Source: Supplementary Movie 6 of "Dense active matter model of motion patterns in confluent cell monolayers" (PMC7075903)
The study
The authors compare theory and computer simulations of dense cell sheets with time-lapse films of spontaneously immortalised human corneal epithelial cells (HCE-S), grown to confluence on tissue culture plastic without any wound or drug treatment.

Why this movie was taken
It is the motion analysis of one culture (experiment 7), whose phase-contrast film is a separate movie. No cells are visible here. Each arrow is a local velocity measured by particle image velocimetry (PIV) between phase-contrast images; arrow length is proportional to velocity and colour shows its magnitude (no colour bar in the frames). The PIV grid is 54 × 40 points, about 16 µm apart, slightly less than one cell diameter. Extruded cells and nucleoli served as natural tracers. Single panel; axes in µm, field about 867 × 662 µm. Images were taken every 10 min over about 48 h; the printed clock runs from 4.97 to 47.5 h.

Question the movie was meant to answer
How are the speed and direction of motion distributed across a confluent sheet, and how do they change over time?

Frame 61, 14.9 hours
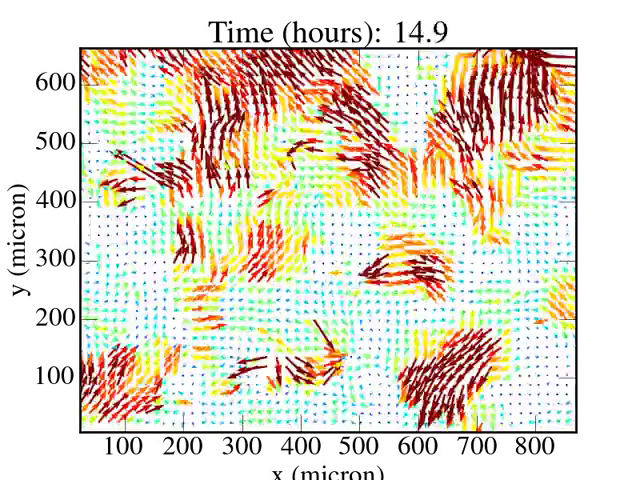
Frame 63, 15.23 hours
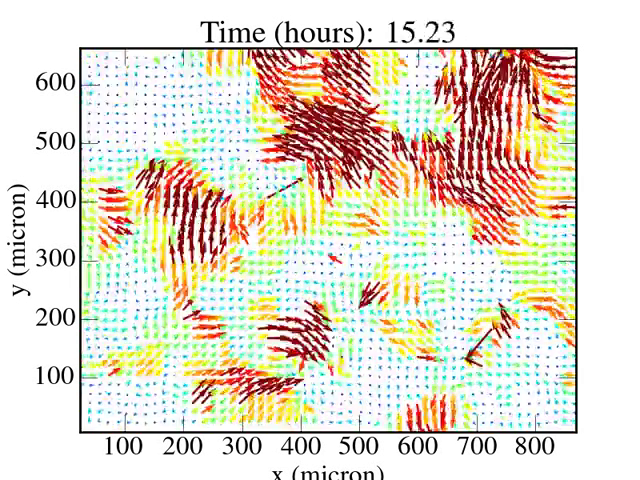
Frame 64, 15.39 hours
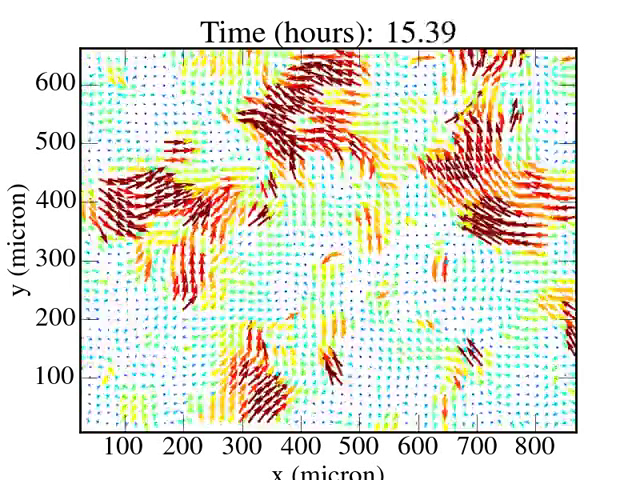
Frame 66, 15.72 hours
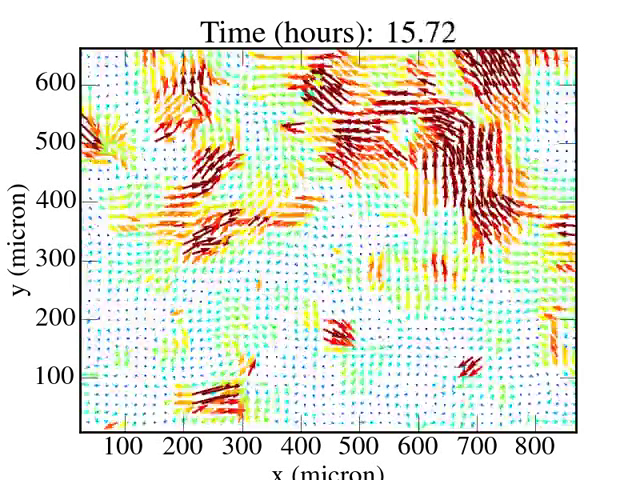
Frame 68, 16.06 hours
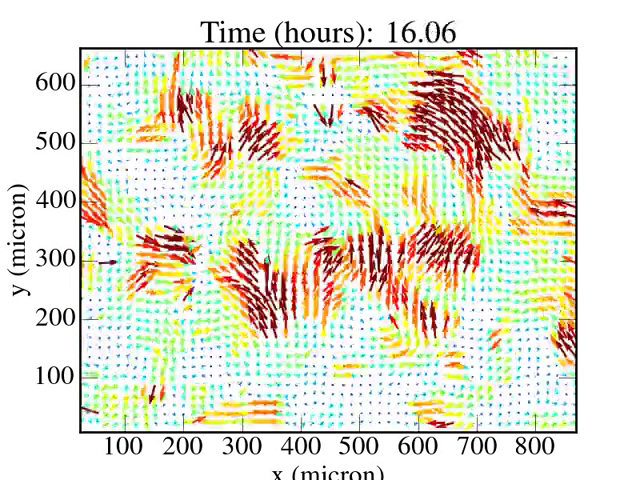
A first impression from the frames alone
Recruitment may travel backward through the sheet about ten times faster than the cells move. Seen: at 14.9 h fast upward motion lies along the top. At 15.2-15.4 h its base on the right reaches farther back. By 15.9-16.1 h the fast upward cells are in the middle of the field, and at 17.05 h weaker upward or up-left patches lie lower still. Read by eye from the axes, the active zone retreats about 250-300 µm in a little over an hour while its cells move the opposite way at about 20 µm/h. The notes treat these as successive recruitments; together they look like one rearward front. Established: backward mechanical waves are known in epithelia expanding into free space. Inference: in an unwounded sheet, cells that start to move could strain those behind them, which polarise and follow. The upward pull could begin at the retracting mass the notes report at the top right edge, so the strongest burst of the film might have one mechanical trigger rather than chance alignment. A new stream does return at the upper right at 16.7 h, so the front is not clean.

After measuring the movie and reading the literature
Movement spreads backward from a gathering cell mass
Once, in one unwounded sheet of human corneal cells, cells began moving toward a mass that was bunching up at the edge of the view, nearest cells first, so that the start of motion travelled backward about 300 µm in a little over an hour, ten to twenty times faster than the cells moved; whether the mass caused this is not shown.

The question was whether the strongest burst of this film is one front of recruitment running backward through the sheet. The needed tests of cause, pulling or ablating a patch and repeating in other cultures, cannot be done here. This is one event in one culture.

The front itself is real. My PIV of the raw phase film matches the authors' movie. In the right third, cells at y = 500-595 µm begin to move up at 14.8 h, at 357 µm at 15.3 h and at 214 µm at 16.0 h. Estimates run from 170 to 290 µm/h, against cell speeds of 10-18 µm/h. Removing the frame median keeps the order. It is a pulse: by 16.4 h cells near the edge have stopped while those 300-400 µm away still move. The supposed middle band is a one- or two-frame patch, and left and middle flows started earlier.

The phase film shows what the arrows hide: a bright, rimmed cell mass bunches up at that edge, the largest such brightening in the part analysed. Tissue converges on it for four frames. But inflow begins one to two frames before the mass brightens, so the mass could be the product of the flow as easily as its cause.

Does this generalise inside the film? Weakly. Of the 30 strongest brightenings, 11 are followed by inflow spreading outward and none by the reverse, against 6.6 and 5.2 at random times (p = 0.035). Yet only this one gives the strong, far-reaching form, which chance yields in about 10% of trials. Among the 30 deepest sustained sinks 15 spread outward, against 4-13 in 24 simulated films; again only one is strong, and 2 of 24 simulations also have one. A brief snap at the same place 40 min earlier launched nothing.

Two further results hold the claim back. Backward and forward spreads are about equally common, and the second big burst runs forward. A linear active-elastic sheet with no recruitment produces a backward component this large in 7 of 24 films. A passive driven strip fits poorly, but that excludes only passive relaxation, not chance.

Seen: the front, the pulse, the converging mass. Untested: that the mass pulled, and that followers polarised. The paper analyses averaged statistics, and I found no plot of the event. Backward pulses from wounded or expanding edges are known; what is left is one such pulse without a deliberate wound. Deciding experiment: brief versus sustained pulling of a small patch, with and without a protrusion inhibitor.

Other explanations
1) Chance ordering of independently persistent cells in an elastic sheet, the paper's kind of model (about 40%). For: in a linear active-elastic simulation (xi_T² = 10,000 µm², tau = 2.5 h, longitudinal stiffness assumed three times shear, speed matched), 7 of 24 films contain a backward component at least as large as the real one, and the burst's asymmetry (about 4.6 µm/h) lies within the per-film maxima of 3.5-6.5 (8 films). Outside the burst there is no backward bias (0.17 ± 0.45). The 22-24.5 h burst is reversed (-2.2 ± 1.8 at 0.83 h, 160 µm; -4.9 ± 2.1 at 240 µm). Kymograph pieces go backward 46 and forward 35 times, from overlapping strips, so not independent. Against: coincidence with the film's largest brightening; real sinks reach 0.56 per h against 0.24 at most in simulation. But the simulation lacks PIV noise, extrusion and masses, so that comparison is exploratory.

2) Purely passive elastic relaxation after a release (about 10%). For: early slowing. Against: poor driven fits, still only 0.5 at D = 100,000; far motion outlasts near motion. Caveat: the 1D strip ignores lateral input and active forces, so its failure rejects passive spread only and does not separate recruitment from rival 1.

3) Drift, focus, PIV or plotting artefact (<3%). Against: independent PIV, ordered lags, median subtraction.

4) A tear, fold or detachment just beyond the edge, giving a small free-edge response. Compatible with the best explanation; cannot be excluded.

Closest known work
Nearest opened: PMC4109844 (Zaritsky 2014; passages): backward pulses of acceleration and stretch from a wound edge, followed about an hour later by directionality. Same: pulse running against cell motion, hour scale. Differs: wound edge, HGF.
PMC5990758 (Tlili 2018; passages): backward velocity waves from the moving front of expanding monolayers; front cells pull followers, which polarise after a delay. Same: direction and proposed mechanism. Differs: free front, repeated waves, many strips.
PMC6131553 (unwounded keratinocytes, 2018; passages): sheet-wide burst without a wound after serum return. Differs: no local origin or backward front in the passages read.
PMC7235313 and PMC13469578: title and opening only.
What is left as new: one backward pulse in a sheet without a deliberate wound, coinciding with a mass forming at the edge of view.

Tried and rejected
- General backward bias of recruitment: absent outside the burst, reversed at 22-24.5 h.
- 60 strongest instantaneous sinks: inflow falls from 10 to 1 µm/h by 140-200 µm, lag at most 0.33 h; no long wave.
- Backward ordering as proof of an active wave: rejected, simulations without recruitment do the same in 7 of 24 films.
- Mass formation as a clear prior cause: not supported, since inflow starts before the brightening.
- Planar erfc spread: R² 0.62 with D about 1e5 µm²/h, against 0.76 for a constant-speed front with one more parameter. Power-law fits unstable. Telegraph model no better than diffusion.
- Rank correlations near -1 in a check are inflated by smoothing and not used.
- The sink and brightening tests pick the best of several sectors; only the comparison with simulation or random times counts. They were devised after seeing the event, include it, and are not corrected for the number of tests.

